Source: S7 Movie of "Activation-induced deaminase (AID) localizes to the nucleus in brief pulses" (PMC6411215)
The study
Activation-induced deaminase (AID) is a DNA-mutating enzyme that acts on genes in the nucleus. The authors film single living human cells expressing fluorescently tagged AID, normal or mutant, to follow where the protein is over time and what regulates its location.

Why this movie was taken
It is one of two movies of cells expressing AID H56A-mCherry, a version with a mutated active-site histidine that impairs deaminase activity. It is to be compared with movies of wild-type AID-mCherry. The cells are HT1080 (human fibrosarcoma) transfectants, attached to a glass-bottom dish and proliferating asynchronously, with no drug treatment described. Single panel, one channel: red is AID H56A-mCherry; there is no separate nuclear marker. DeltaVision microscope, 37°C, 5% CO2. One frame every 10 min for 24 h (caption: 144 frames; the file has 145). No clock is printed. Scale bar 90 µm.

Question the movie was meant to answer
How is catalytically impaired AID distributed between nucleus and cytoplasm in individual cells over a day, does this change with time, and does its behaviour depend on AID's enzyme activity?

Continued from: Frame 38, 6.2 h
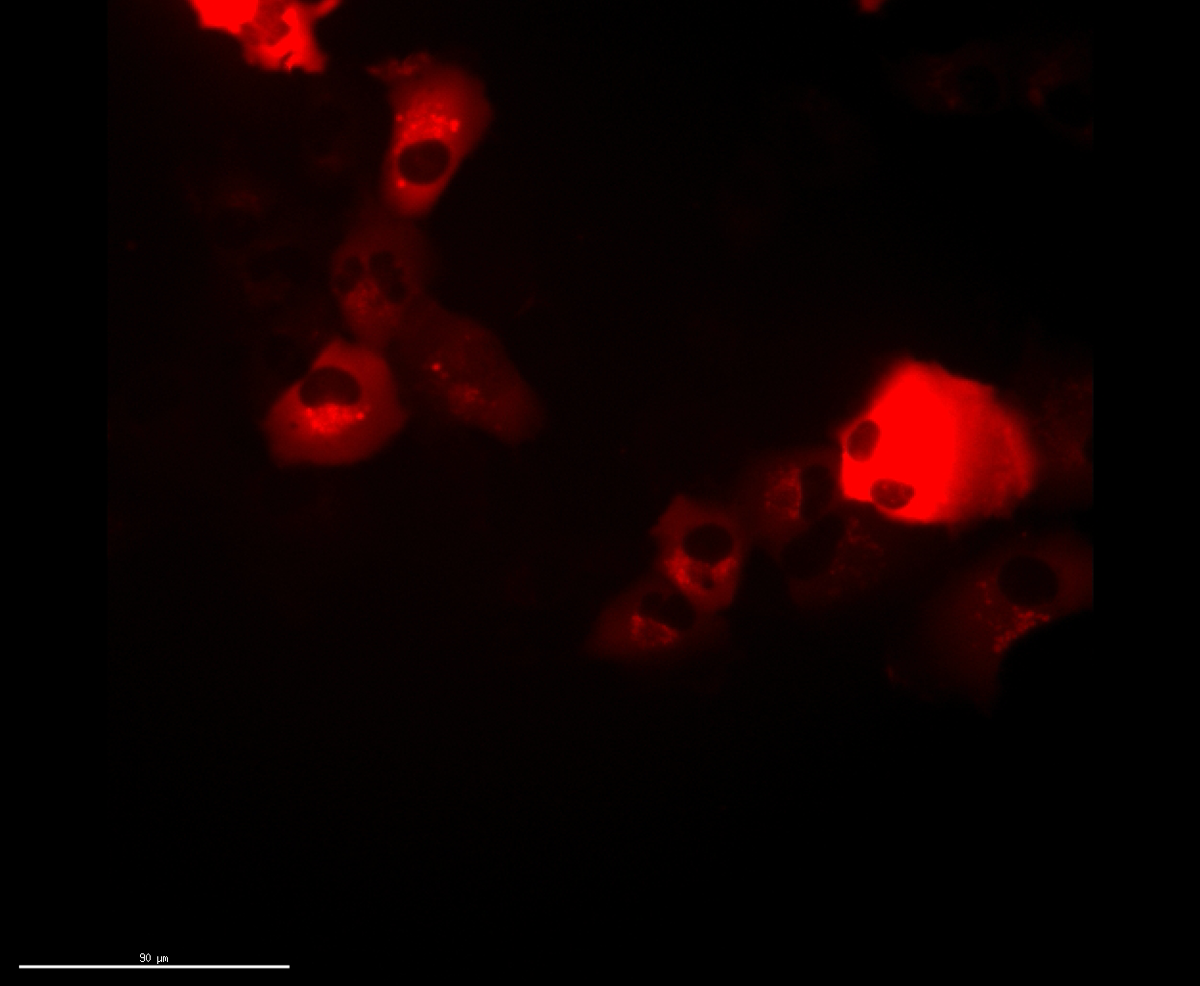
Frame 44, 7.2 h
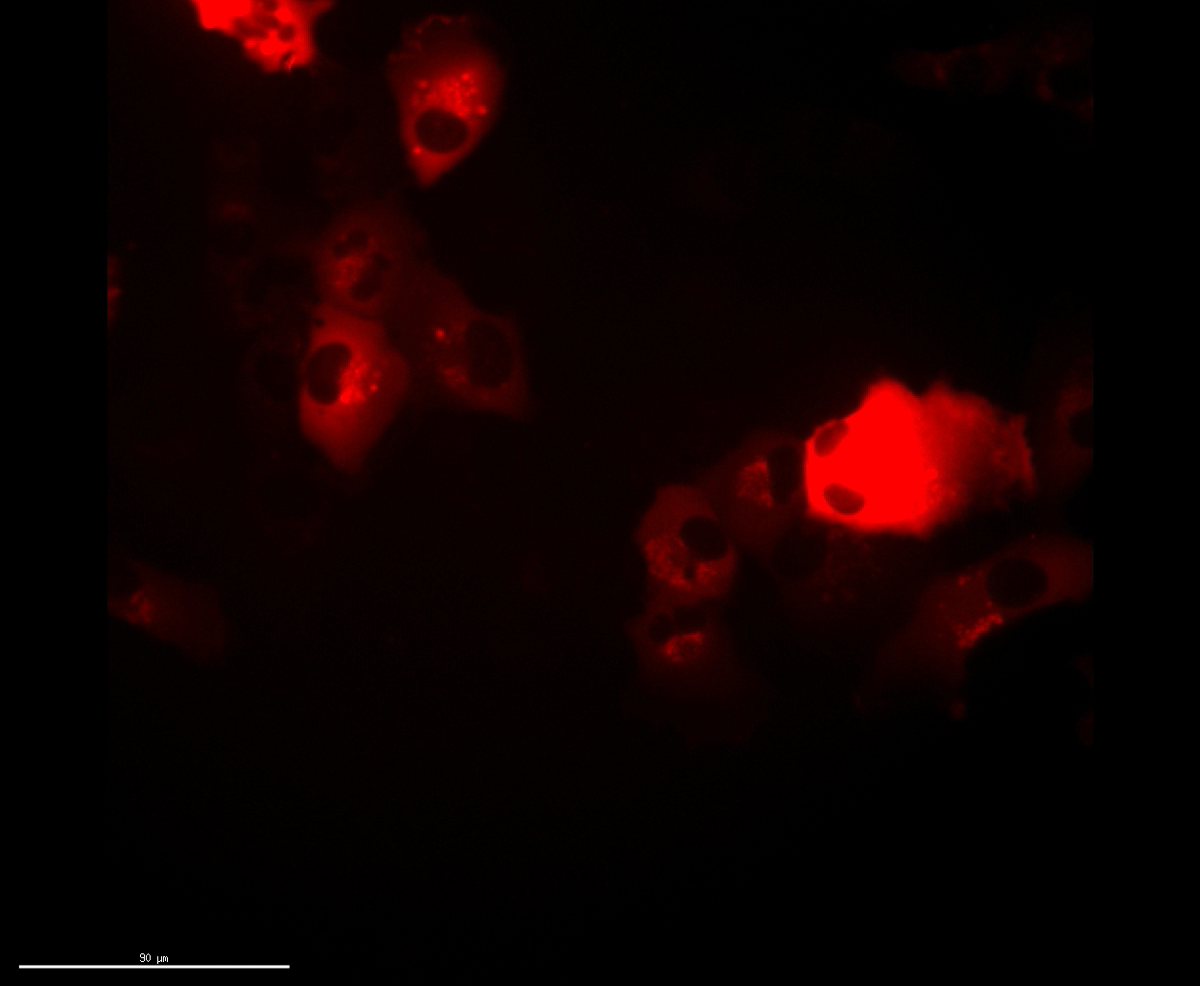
The lower daughter rebuilds AID H56A exclusion after its brief loss. From 6.3 h its nucleus darkens step by step, from about 0.9 of the cytoplasmic level to about 0.7 by 6.5 h, and is a sharp, smooth oval by 7.2 h, about 4 h after division. A fast rise followed by a slower decline over 20 to 30 min is what export or nuclear degradation would produce after a short pulse of nuclear AID, or after a ruptured envelope reseals; a shift of cytoplasm over the nucleus is less likely but not excluded. Its sister keeps a ring of small, separate voids, strengthening the case for an abnormal nucleus.

The brightest cell advances about 12 µm on its nuclear side while its opposite lamella thins and turns ragged, so that side is not a fixed rear; the cell may be reversing polarity. Its lower nucleus stays dark.

In the bright cell beside the daughters, puncta swing from below the nucleus to its side, probably through organelle repositioning as the cell turns. The lower cell of the vertical pair withdraws its long protrusion and shows two adjacent nuclear voids, perhaps a lobed nucleus. Other readable nuclei remain dark, and no cell visibly divides.

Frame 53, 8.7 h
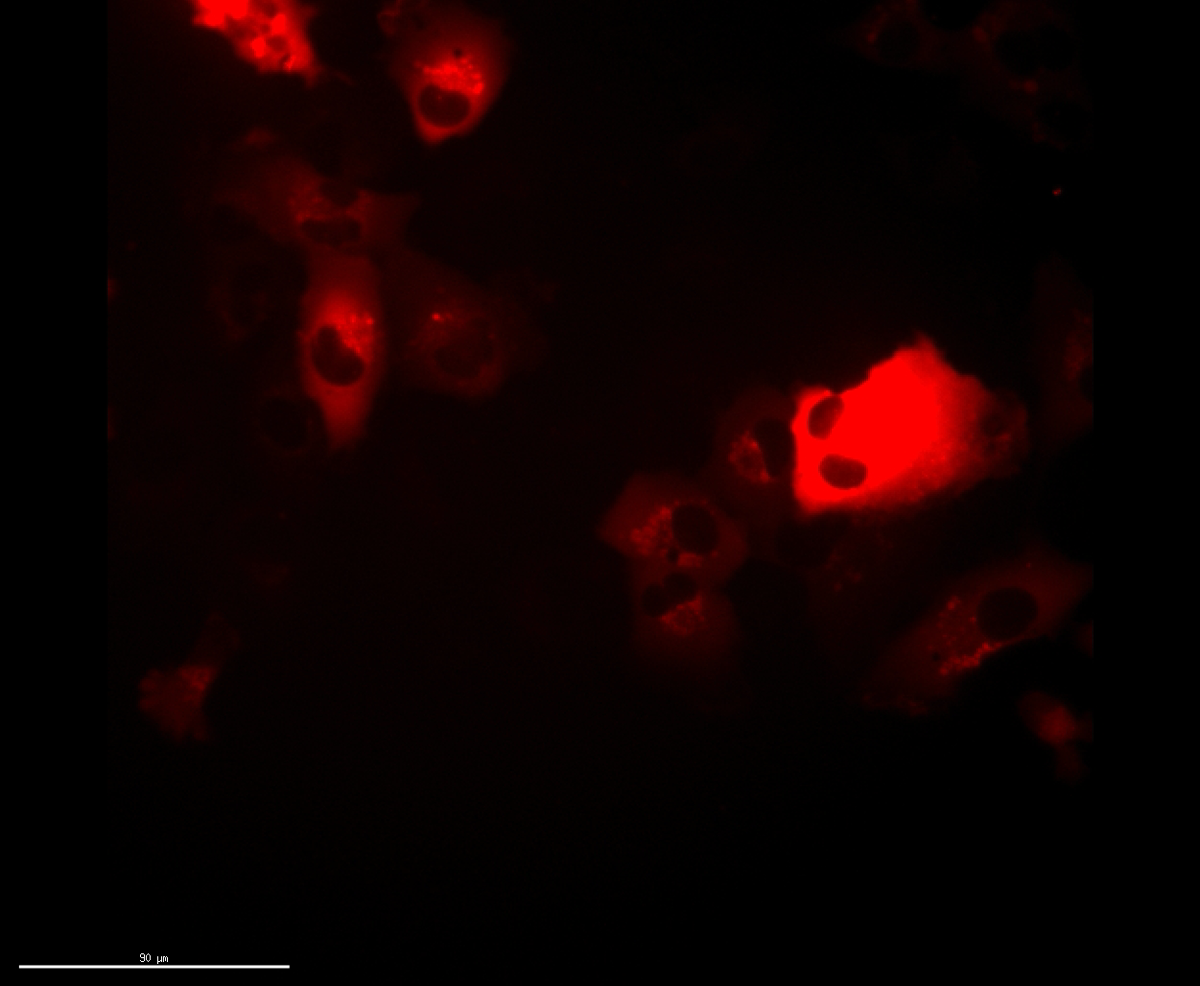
The lower daughter loses AID H56A exclusion a second time, again without rounding. Its nucleus is smooth and dark at 7.5 h, at about 0.65 of the cytoplasmic level; at 7.7 h it has filled, and by 8.0 h it matches the cytoplasm, its signal having almost doubled. Cell area and total fluorescence barely change, and every neighbouring nucleus stays dark, so AID has probably moved into the nucleus. From 8.2 to 8.5 h the void returns, wrinkled and still paler than before. About 40 min of filling and gradual recovery fits a pulse of import outpacing export. It also fits rupture and resealing of the envelope, which happens in interphase cells in other work (PMC8657813) and would suit the change from a smooth nucleus to a wrinkled one. Overlying cytoplasm is a weaker explanation. Whichever holds, the mutant still restores exclusion.

Elsewhere AID stays out of readable nuclei. The brightest cell's two nuclei are clean dark ovals as its opposite lamella thins. The sister keeps its several small voids, and the bright neighbour elongates around an indented dark nucleus. The vertical pair's lower cell keeps its paired voids.

Two dim cells crawl in at opposite margins, each with a paler nucleus at the rear and bright perinuclear cytoplasm ahead, so they exclude AID too. No division is visible.

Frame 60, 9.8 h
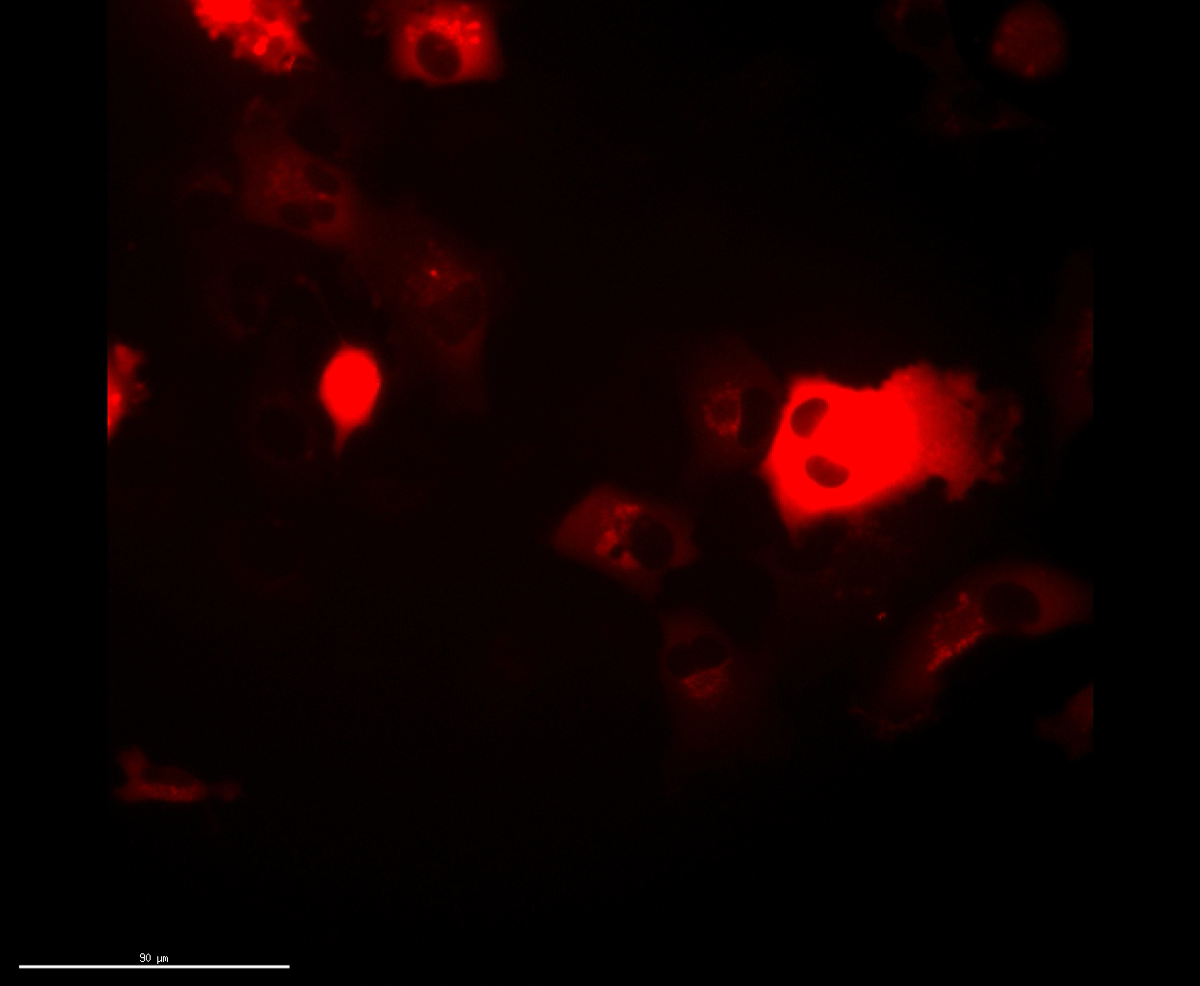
The bright neighbour of the two daughters rounds up, probably entering mitosis, and loses AID H56A exclusion as it does so. Its indented nucleus is still dark at 9.2 h. By 9.3 h the void is gone while the cell is still long and narrow, its footprint only about a fifth smaller; nuclear signal has nearly tripled and equals the surrounding cytoplasm. Most of the cell is not yet saturated, so AID has probably mixed into the nuclear space rather than merely being hidden. The first dividing cell likewise lost its void before becoming a ball, so early envelope breakdown is the simplest cause, although nuclear import just beforehand cannot be excluded. The cell shortens into a saturated ball by 9.7 to 9.8 h with thin tethers, probably retraction fibres. Death remains possible until it divides.

A dim cell near the upper right edge fills its nuclear void by 9.7 h and is a compact ball by 9.8 h, perhaps another mitotic entry.

Other readable nuclei stay dark, including both in the brightest cell, whose ragged lamella persists. The upper daughter's small voids now read as about three larger lobes, so some may be joining or overlapping. The vertical pair separates, and the lower cell's paired voids press together into one broad, cleft shape, which favours a lobed nucleus over two separate ones.

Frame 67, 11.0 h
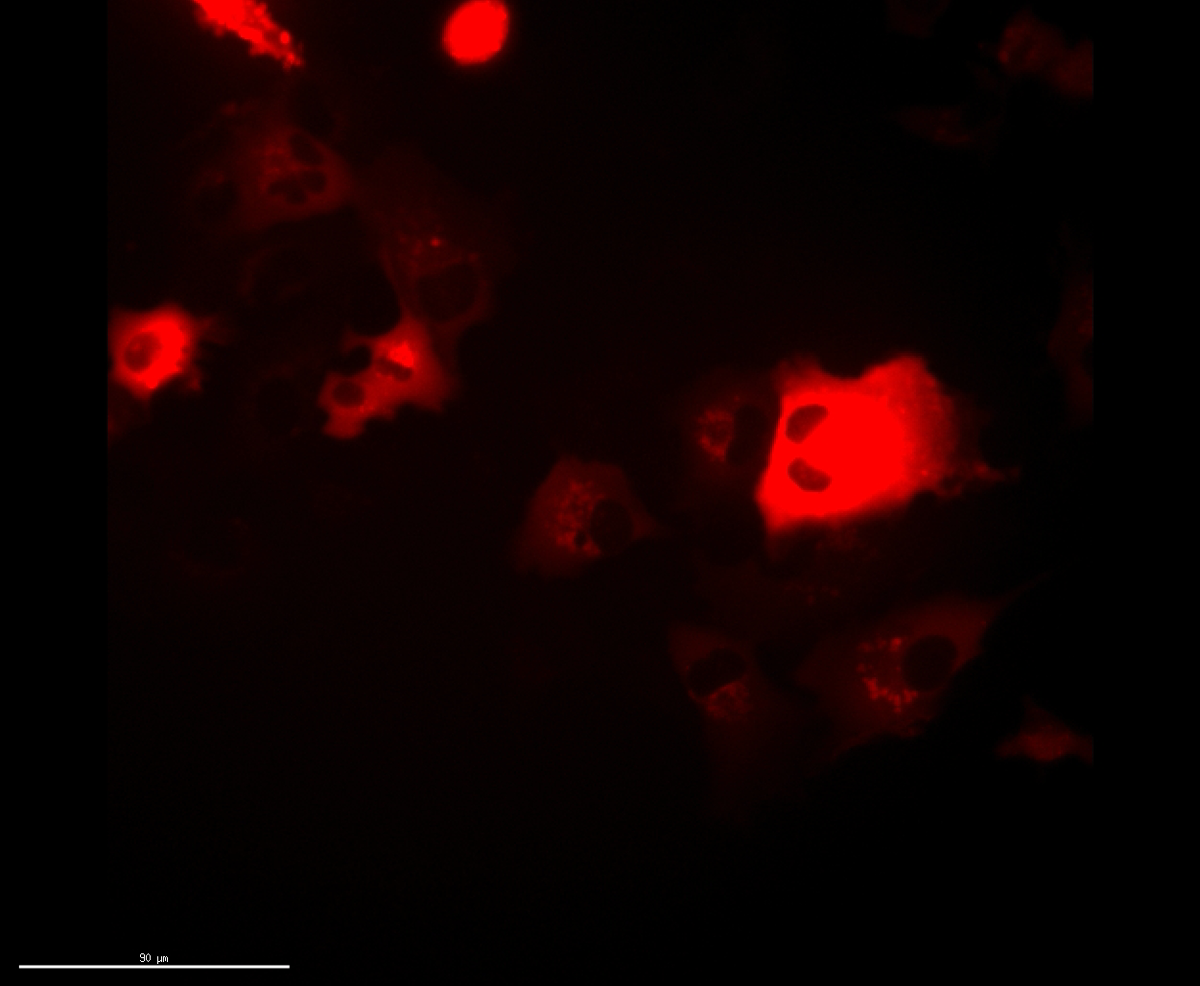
The bright rounded cell divides and restores AID H56A exclusion in both daughters within about half an hour, confirming mitosis rather than death. The ball splits between 10.2 and 10.3 h into two compact daughters joined by a thin bridge. The upper daughter has a dark band by 10.7 h, while the lower is still mottled; both show nuclear voids by 10.8 h as they respread. This clearer repeat of the first division suggests that post-mitotic re-exclusion does not need deaminase activity. The new voids still look greyer than many interphase nuclei, which could mean residual nuclear AID awaiting export or degradation, or simply overlying cytoplasm in thick cells.

The dim ball near the upper right edge also splits in two by 10.7 h, though its daughter nuclei remain unreadable. The bright cell at the top margin keeps a dark nucleus until 10.3 h, has lost it by 10.5 h while its edge is still spread, and is a saturated ball by 10.7 h. Losing the void before full rounding therefore recurs, as expected if the envelope opens early in mitotic entry.

Other readable nuclei stay dark, including both in the brightest cell; the earlier upper daughter keeps its three voids.

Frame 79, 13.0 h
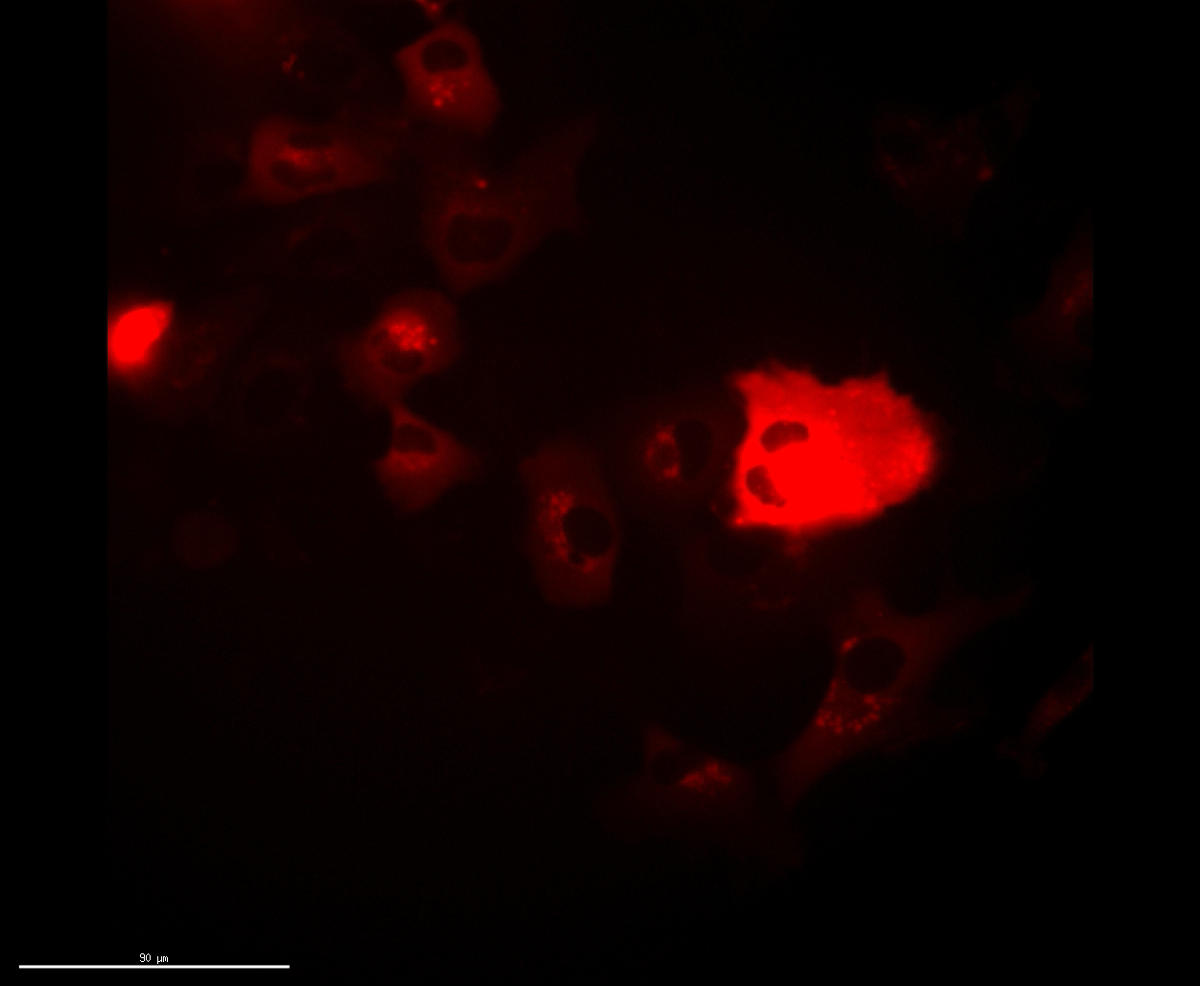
Several cells pass through mitosis, each losing AID H56A exclusion on entry and regaining it afterwards. The rounded cell at the top margin splits into two lobes at 11.3 h, one soon leaving view; the other respreads, with a dark nucleus by 12.0 h that is sharp by 13.0 h. The left-margin cell, nuclear-dark at 11.2 h, is a saturated ball by 11.3 h and stays round for over an hour. At 12.7 h a second, blurred mass appears against it and by 12.8 h there are two bright lobes, so it probably divides, one daughter at first out of the focal plane. About 90 min from rounding to division is slower than the roughly 50 to 60 min of the earlier mitoses. The two bodies then overlap at the margin.

The earlier bright daughters separate, flatten and dim while their nuclei become darker, favouring thick cytoplasm or brief residual nuclear AID H56A over a lasting nuclear pool. The upper daughter gathers puncta beside its nucleus.

The brightest cell's lower nucleus becomes notched but stays dark. A faint cell below the left cluster changes from a ring around a void to a uniform disc from 12.3 h, which fits another mitotic entry.

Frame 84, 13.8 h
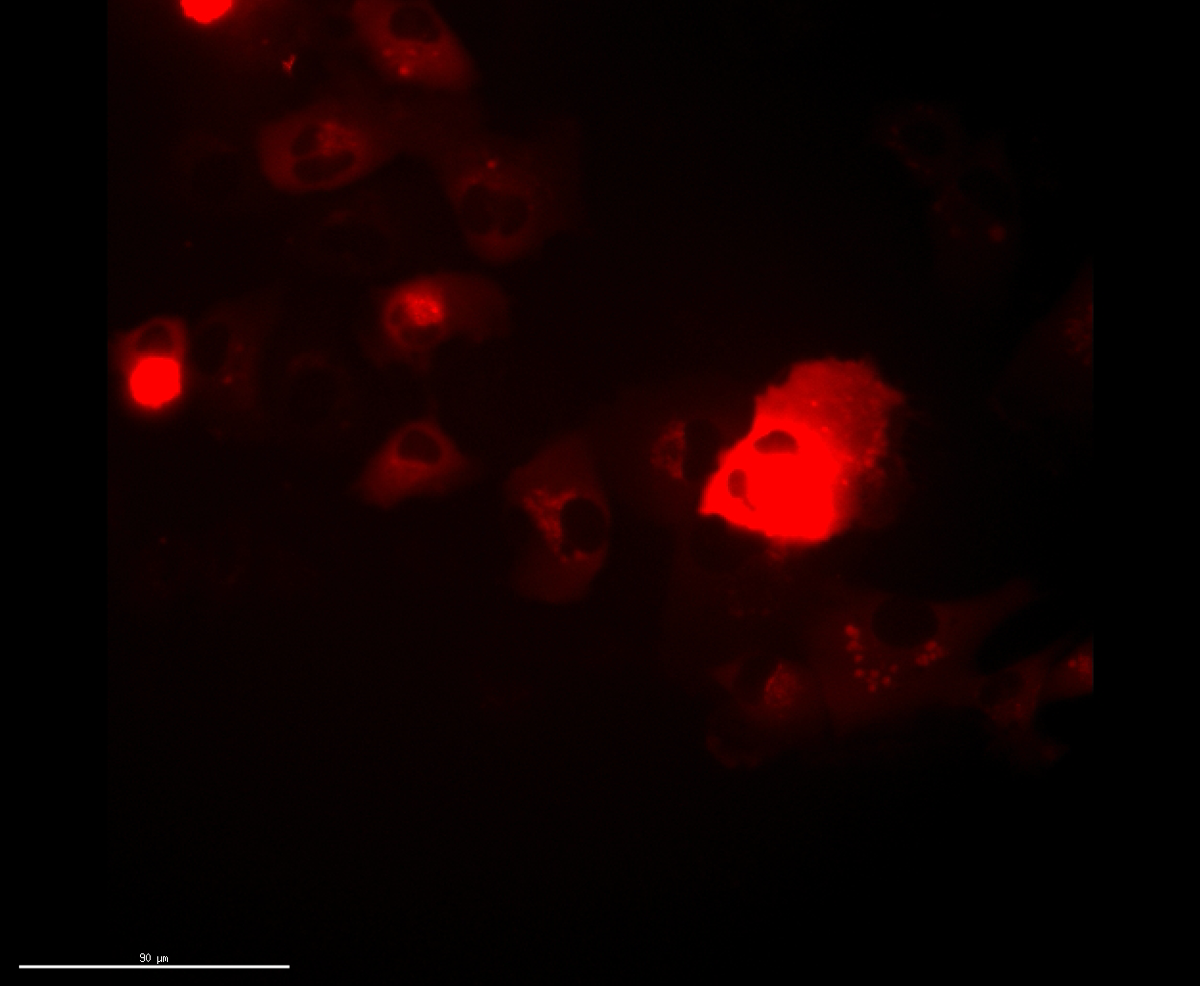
The left-margin cell's two probable daughters leave mitosis at different speeds. One is spread by 13.3 h and shows a dark nucleus by 13.5 to 13.8 h, so it has already rebuilt AID H56A exclusion. The other is still a compact, saturated ball pressed against it. Their unequal brightness fits a flat cell beside a thick one, and the ball's delay could reflect slow reattachment after it lifted from the dish; arrest or death of that daughter remains possible. The faint disc below also divides: two very faint cells lie side by side from 13.3 h, and at least one has a pale void again by 13.8 h, so even this dim cell shows loss and return of exclusion.

At lower right, a cell suddenly recoils about 45 µm between 13.2 and 13.3 h as its punctate neighbour loses its tail. Stretched adhesions probably released under tension. The recoiled cell's nuclear void is briefly obscured, then returns, consistent with masking by thickened cytoplasm.

The brightest cell withdraws and thins its outer lamella, yet both nuclei stay dark. Another saturated ball enters at the top margin, its stage unknown.

